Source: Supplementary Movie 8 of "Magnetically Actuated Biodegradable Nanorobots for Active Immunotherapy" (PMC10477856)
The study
The authors make OCS-robots, roughly 500 nm porous calcium carbonate particles that carry the antigen ovalbumin (OVA) and superparamagnetic iron oxide (SPIO). They drive them with a rotating magnetic field from a three-axis Helmholtz coil system and test them as a moving vaccine carrier for melanoma in mice.

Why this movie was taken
It is part of the motion-control tests, run before the cell and animal work. It appears to be the diluted whole blood experiment (species not stated), with the field's pitch angle set to 90°; the main text numbers its movies differently from the supplement. Single grey transmitted-light panel, with no fluorescent marker. The small dark particle marked in red is the tracked robot. Red circles and the joining line are a software overlay of its tracked positions, not a stain. The large round objects with concentric rings are cells; their type is not labelled. Frame interval, duration and field frequency are not stated. Scale bar 10 µm.

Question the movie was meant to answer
How does a magnetically driven robot move in a fluid crowded with cells, and how does its path relate to the cells around it?

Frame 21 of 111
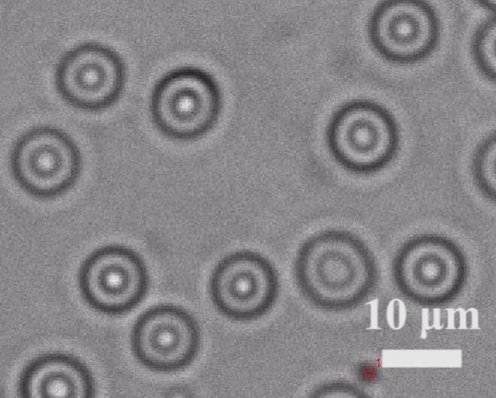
This is a passive suspension of blood cells with one magnetically driven particle among them. The film opens with a title saying the robot is targeting a specific cell, so steering is intended, but no target is marked. The round cells, about 8-9 µm across, are probably erythrocytes, which make up most of the cells in blood. They do not swim, and they move only by settling, Brownian motion or flow. Their concentric rings come mainly from diffraction by slightly defocused cells, so they should not be read as nuclei or organelles. One wider cell with a dim centre may lie at another height or be a different cell type.

The robot's SPIO should turn with the rotating field. At this scale viscosity dominates and inertia is negligible, so rotation alone gives little net travel. Near a wall, unequal drag on the two sides can convert spin into rolling, probably the mechanism here, although the axis from which the 90° pitch is measured is not given. Cells respond negligibly to such fields, so they act as soft obstacles that could block, deflect or be moved by the robot.

Dilution has left most cells separate, with plasma-filled gaps many robot diameters wide. The robot, marked 1, sits beside a cell only partly in view. Its dark image is about 2 µm wide, several times the nominal 500 nm, because of defocus or because it is a small cluster, so images that touch need not mean surfaces that touch. No path line is drawn yet, so whether it is already moving is unknown.

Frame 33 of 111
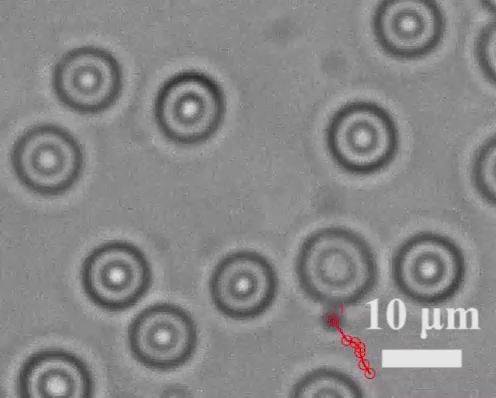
The robot is now travelling through the plasma. It has left the partly visible cell and covered about 8 µm, roughly sixteen of its nominal diameters, to reach the lower edge of the wide, dim cell. Most other cells shifted only about half a micrometre, in differing directions, so bulk flow cannot explain this path; magnetically driven rolling along a wall probably does.

Progress is uneven: the robot slows and bends mid-gap, then makes its longest step toward the wide cell. With negligible inertia, such changes should reflect momentary changes in torque, wall grip or drag, with Brownian kicks added; the frames cannot separate these.

The cell it left moved about 2.6 µm in roughly the same direction, far more than its neighbours. Nearly all of that came while the robot was still within about 9 µm of its centre, and the cell hardly moved during the robot's long step away. Flow from the spinning robot therefore probably dragged it, though its centre is out of view and local drift is possible. The wide cell shows no clear displacement or indentation, so contact is unproven; the two may lie at different heights.

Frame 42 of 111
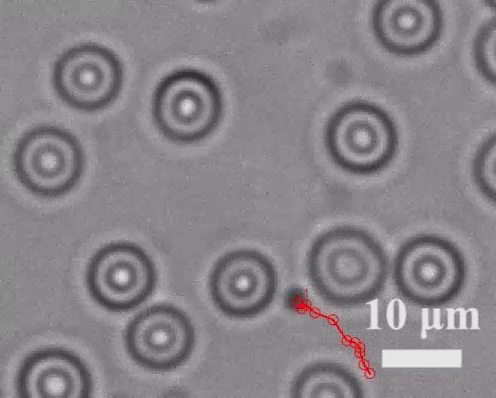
The robot is passing around the wide cell rather than being stopped by it. It skirts the cell's lower edge and reaches the gap between it and the next cell, about 5 µm farther on. Most of that distance comes early. It then almost halts at the gap's entrance before its dark body moves off into the gap, slightly ahead of its last tracked point. The pause may reflect extra drag or brief contact near the cells, weaker wall traction or a change of field.

The wide cell, which had not clearly moved before, shifts about 1.5 µm toward its other neighbour, against the robot's heading, widening the gap. Distant cells move only about 0.1-0.4 µm, so drift alone fits poorly. The push is mostly sideways to the line joining the two, as flow around a spinning particle would give. The cell keeps moving while the robot stalls, which spin without progress allows but which leaves some drift possible. It shows no clear dent.

The cell the robot first left moves about 0.9 µm more after the robot's departure, at about half its earlier average rate, so part of its motion may be drift.

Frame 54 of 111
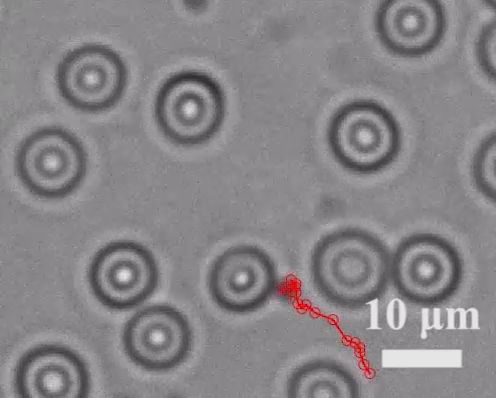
The robot's directed run gives way to slow, restricted motion in the gap. It first advances about 2 µm between the wide cell and the smaller cell facing it, dwells there with its tracked positions piling up, then turns sideways until its dark body meets the smaller cell's rim. It now lies beside that cell, but binding or true contact is unproven because their heights could differ and the robot's blurred image is wider than its nominal body.

Nearby surfaces add viscous drag, and a soft membrane could block a rolling particle, so confinement may contribute. With other, larger rolling microrobots under a low ceiling, however, it cut speed strongly only at fast rotation [PMC9586970], and the frequency here is unknown. Weaker wall grip or changed field steering could do the same. A faint, unmarked particle above the gap wanders about 2 µm, so Brownian motion could account for much of the robot's late jitter.

The smaller cell shifts only about 0.6 µm, barely more than distant cells, and shows no clear dent, giving no evidence of pushing. The wide cell's motion has tapered to about 0.5 µm as the robot moves away from it. My earlier "passing around" was premature: the robot has entered the gap but not cleared it.

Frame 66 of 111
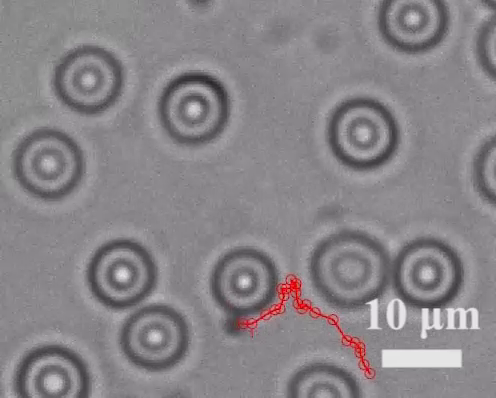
The robot has resumed directed travel and is following the outer edge of the smaller cell. It leaves the gap by the side it entered, so it has not crossed between the two cells, and then covers about 8 µm, roughly a quarter of the way around the rim. It creeps out of the gap at first, makes its fastest move as it rounds the cell, then continues at about half that pace. The faint unmarked particle nearby moves only about 1 µm, so Brownian motion or flow alone is unlikely to explain this; rolling has probably regained effective traction.

The fastest steps come while the robot is as close to the rim as it ever gets, so nearness to a membrane does not by itself slow it. The membrane probably acts as a curved barrier, turning forward drive into sliding or rolling along its side, though deliberate field steering could produce the same curve. The changing position argues against firm attachment to one spot, but weak, shifting contact is possible, as is a particle carried by a turning cell, since a round cell hides its own rotation.

The cell shifts only about 0.5 µm, like its neighbours, and keeps its outline, so the robot bypasses it without measurable pushing.

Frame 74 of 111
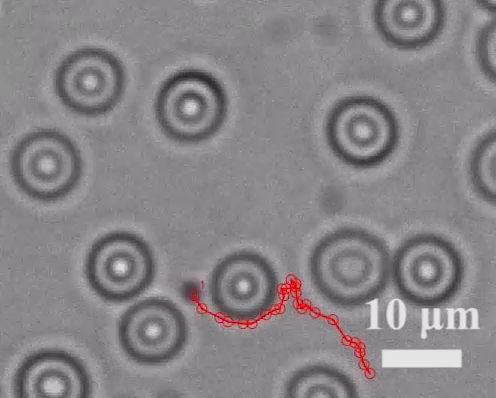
The robot completes about half a circuit of the smaller cell and now lies on the side opposite the gap where it stalled. It covers about 7 µm without the earlier stalls, passing between this cell and the next pair, so the open plasma there seems to offer little resistance. A faint unmarked particle moves about 1.8 µm, roughly parallel to the robot's latest heading, so drift may add to the motion but cannot supply all of it.

The robot's separation from the rim widens by about 1 µm, leaving clear plasma between them. This weakens my idea of a particle carried by a turning cell and argues against lasting adhesion. The path keeps curving despite the widening, so field steering now looks likelier than membrane contact alone, though near-surface flow could also contribute.

The smaller cell shifts about 0.6 µm against the robot's latest heading, mostly late, while the neighbouring pair on its other side moves nearly 1 µm with it. Opposite motion on the two sides is what a particle spinning about the viewing axis would produce. The pair began moving while the robot was still about 14 µm from its upper cell, so independent drift may contribute. No cell is visibly deformed.

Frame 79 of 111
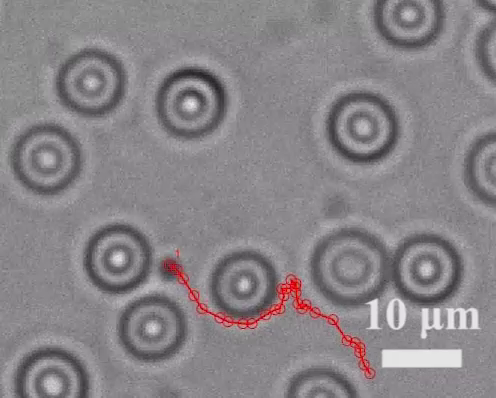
The robot is now leaving the smaller cell rather than continuing around it. It moves about 4 µm into the plasma between that cell and the upper cell of the neighbouring pair, and its distance from the smaller cell's rim roughly doubles, further evidence against lasting adhesion. Half of the advance comes in one early step, then it creeps. Over 1 µm of plasma still separates it from the upper cell, so a collision is unlikely; weaker wall traction or a changed field are possible causes. The faint particle moves about 1 µm roughly the opposite way, so shared flow does not explain the robot's advance.

The upper cell shifts about 1 µm, but a cell well beyond the robot's reach moves about 0.8 µm the same way, so local drift is likelier than pushing.

The path straightens as the robot leaves the rim, so my preference for field steering over guidance near the membrane was too strong; both remain possible.

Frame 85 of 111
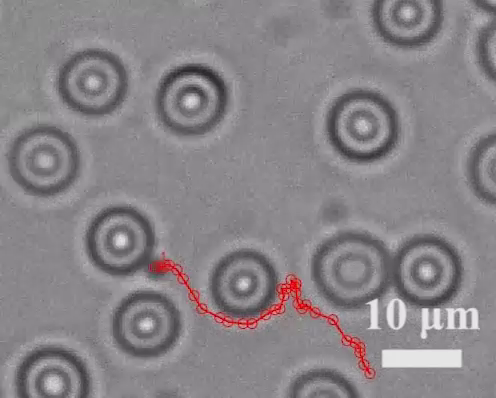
The robot is creeping toward the opening between the paired cells, and its dark body now meets the upper cell's rim. It covers only about 1.9 µm in small steps, and it was already slow before reaching the rim. Contact therefore cannot explain the whole slowdown; added drag near the cells, weak wall traction or a changed field could.

The upper cell moves about 2.3 µm, roughly at right angles to the robot's heading, and the lower one shifts about 0.9 µm, so the gap between them widens by about 1 µm. Distant cells shift under 0.5 µm, which weakens my earlier preference for simple local drift. The upper cell was moving before the apparent contact, outpaces the robot and moves mainly across, not along, the line joining them, so simple pushing fits poorly. Being carried sideways by flow around the spinning robot fits better, since such flow needs no contact and acts at a distance, though the robot's rotation is not resolved and some independent drift is possible. Neither cell is visibly dented, and adhesion is unproven.

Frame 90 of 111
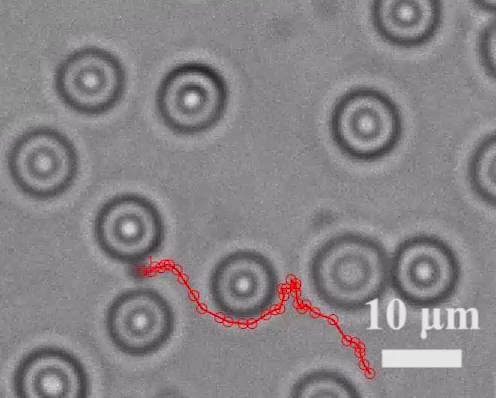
The robot is threading between the paired cells and has reached about the narrowest point without clearing it. It advances about 2 µm, slowly at first and faster in the later steps, so the cells do not block it. Its centre stays about 5.5-6 µm from that of the upper cell as it slides along the rim. This fits loose, shifting contact or lubricated rolling better than fixation at one membrane site, though firm attachment to a turning cell remains possible.

The upper cell keeps moving about 2 µm, partly away from the robot and partly against its heading, while the lower one shifts about 0.9 µm along the robot's path. Their gap widens to roughly 3 µm, and most distant cells move under 0.5 µm. Both cells are therefore being carried the same way round the robot, which local flow from its spin explains better than drift or a straight push. The upper cell's motion began before apparent contact, which such flow allows.

Neither cell visibly dents. A faint particle drifts about 1.6 µm along the robot's heading, so this short advance alone does not prove magnetic drive.

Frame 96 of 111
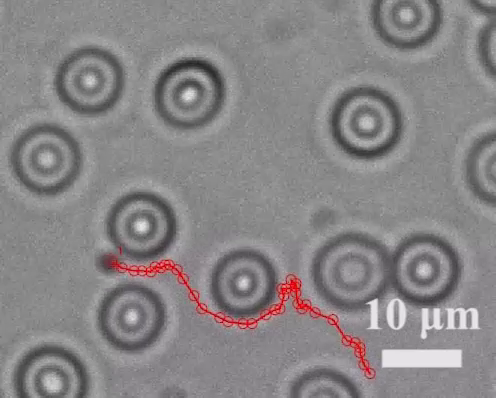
The robot has passed the narrowest point between the paired cells and is emerging into open plasma. It advances about 4 µm, roughly twice the previous interval's distance, without stalling. Its path bends around the upper cell's rim late on, while its distance from that cell's centre stays near 5.5-6 µm.

The two cells slide past each other: the upper moves about 1.6 µm against the robot's heading, the lower about 1.2 µm mostly along it. Most others move under 0.7 µm. The gap no longer widens, so wedging apart fits poorly. A spin component parallel to the viewing axis could drag the facing membranes in opposite directions and let the robot roll along the upper cell as a soft wall. The same spin sense could explain its earlier path around the smaller cell, which strengthens the case for near-surface guidance there. The robot's rotation is not resolved, but steering alone would not make the cells slide in opposite directions, so only the path, not the cells' motion, is left easily explained without spin.

Neither cell visibly deforms.

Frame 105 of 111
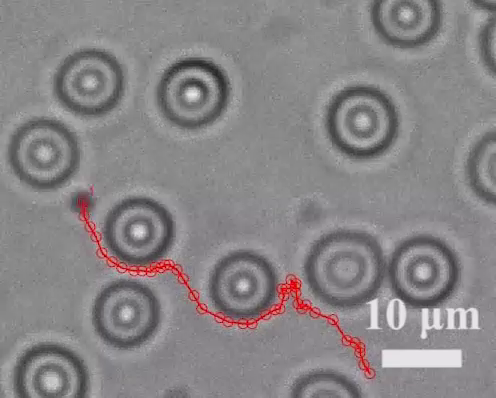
The robot has escaped the paired cells and is running through open plasma toward the next cell ahead. It covers about 8 µm, slightly faster at first than later, without stalling. A faint particle drifts about 2 µm partly along this heading, so drift may contribute but cannot supply most of the advance.

The robot swings roughly a fifth of the way around the upper cell, while its distance from that cell's centre grows from about 6 to 8 µm, mostly in the second half of the run. Lasting adhesion therefore looks very unlikely. The curve starts close to the membrane and continues as the robot peels away, so near-surface rolling could begin the turn, with field steering probably extending it.

The upper cell now shifts about 0.7 µm, mainly against the robot's new heading, as counter-drag from a spinning particle would predict. But the wide cell, far from the robot, moves about 0.9 µm and separates from its neighbour, so independent drift could explain this shift. It explains the earlier, faster and opposite sliding of the pair less well. The cells keep their outlines.

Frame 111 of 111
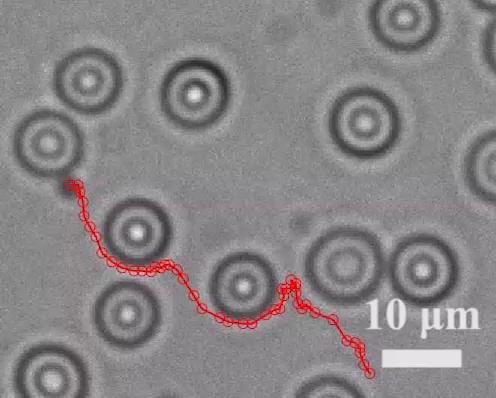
The robot now meets the next cell and begins to turn along its rim. It advances about 2 µm, slower than in the last run, then shifts about 1 µm sideways once its dark body reaches the edge. The faint particle drifts about 1.5 µm partly against the approach, so shared flow does not explain it.

The cell moves about 1.4 µm, partly away from the robot and partly against its sideways turn, nearly closing the gap to its neighbour. Most other cells move 0.5 µm or less. The cell was moving before apparent contact and slows to about half its pace as the robot turns, so flow from the approaching, spinning robot is likelier than a push by contact, with some drift possible. Neither dent nor adhesion is evident.

The opening title says the robot is targeting a specific cell, and the run ends here, so this is probably the target, though none is marked. Nothing shown tells whether the robot stays or what it does to the cell. Across the movie the robot moves about as fast beside cells as in open plasma, so cells do not consistently slow it. They may help bend its path, but without the field settings steering cannot be separated from membrane guidance.

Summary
Blood cells here are passive, soft obstacles. The SPIO-bearing robot probably turns with the rotating field and gains travel by rolling against a wall, though its rotation is not resolved. No clock is shown, so times are frame numbers. The opening title (frames 1-20) says the robot is targeting a specific cell, but none is marked.

The robot left a partly visible cell (frames 21-33), skirted the wide cell and nearly stopped in the gap beside it (42-54). It then backed out and ran about halfway around the smaller cell (54-74). It left that rim, crept to the paired cells (79-85), threaded between them (90-96) and ran through open plasma (96-105). It ended turning along one more cell's rim (111), probably the target. Net displacement was about 45 µm, against roughly 0-2.5 µm for most cells, so drift alone cannot explain it.

The pair moved about 6-7 µm each. Cells within about 9 µm of the robot were mostly carried the same way round it, clockwise as viewed, while distant cells showed no such motion. Flow from a spinning robot explains this better than drift or pushing. No cell visibly dented, and no lasting adhesion was evident before the final encounter.

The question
The movie answers this partly. It clearly shows that the robot can travel among diluted blood cells by an uneven, curved path that bends around cells and, in one case, passes between two, and end beside a chosen-looking cell. Frames 54-74 show it following the smaller cell, 85-96 the passage through the pair, and 96-105 the escape. It is slow at 42-54 and 79-85, but its speed overall does not depend on how near a cell is, and its runs beside rims include fast ones, so cells are not shown to slow it.

The cause of the bends is not settled. The title implies deliberate steering, and the study's cell-free movie of a predefined "N" track shows that the robots can be paused and turned sharply without cells. Membrane guidance would look similar without the field record. Heights are unknown, and the robot's image (about 2-2.5 µm) is wider than its nominal 500 nm, so contact is unproven. There is no field-off control. Undiluted blood, which is far more crowded, is untested here.

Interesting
1. The robot passes the wide cell, the smaller cell, the upper paired cell and the last cell with each on the same side of its heading; the starting cell and the lower paired cell lie on the other. A spin component parallel to the viewing axis could make it roll along membranes with one handedness. Confidence is low to moderate, since steering could do the same. Reverse the spin sense under a constant field programme and compare cells with rigid beads.

2. The upper paired cell moved about 4 µm in frames 79-90, mainly sideways to the line joining it to the robot, and the lower one moved the opposite way. The smaller cell, by contrast, hardly responded and may be stuck down. In the study's cell-transport movie a cell circles about half a turn around a robot in the same clockwise sense, sometimes with a visible gap. Stirring by the robot could thus move cells without gripping or denting them. Confidence is moderate, because rotation is not resolved. Map flow with tracer beads, field on and off, with and without a robot.

3. The robot dwelt beside the smaller cell and then left (42-66). This could be brief, reversible adhesion, perhaps altered by plasma proteins on the carbonate, or simply a field change, as in the cell-free dwells. Confidence is low. Compare dwell times in plasma and protein-free buffer with the field logged.

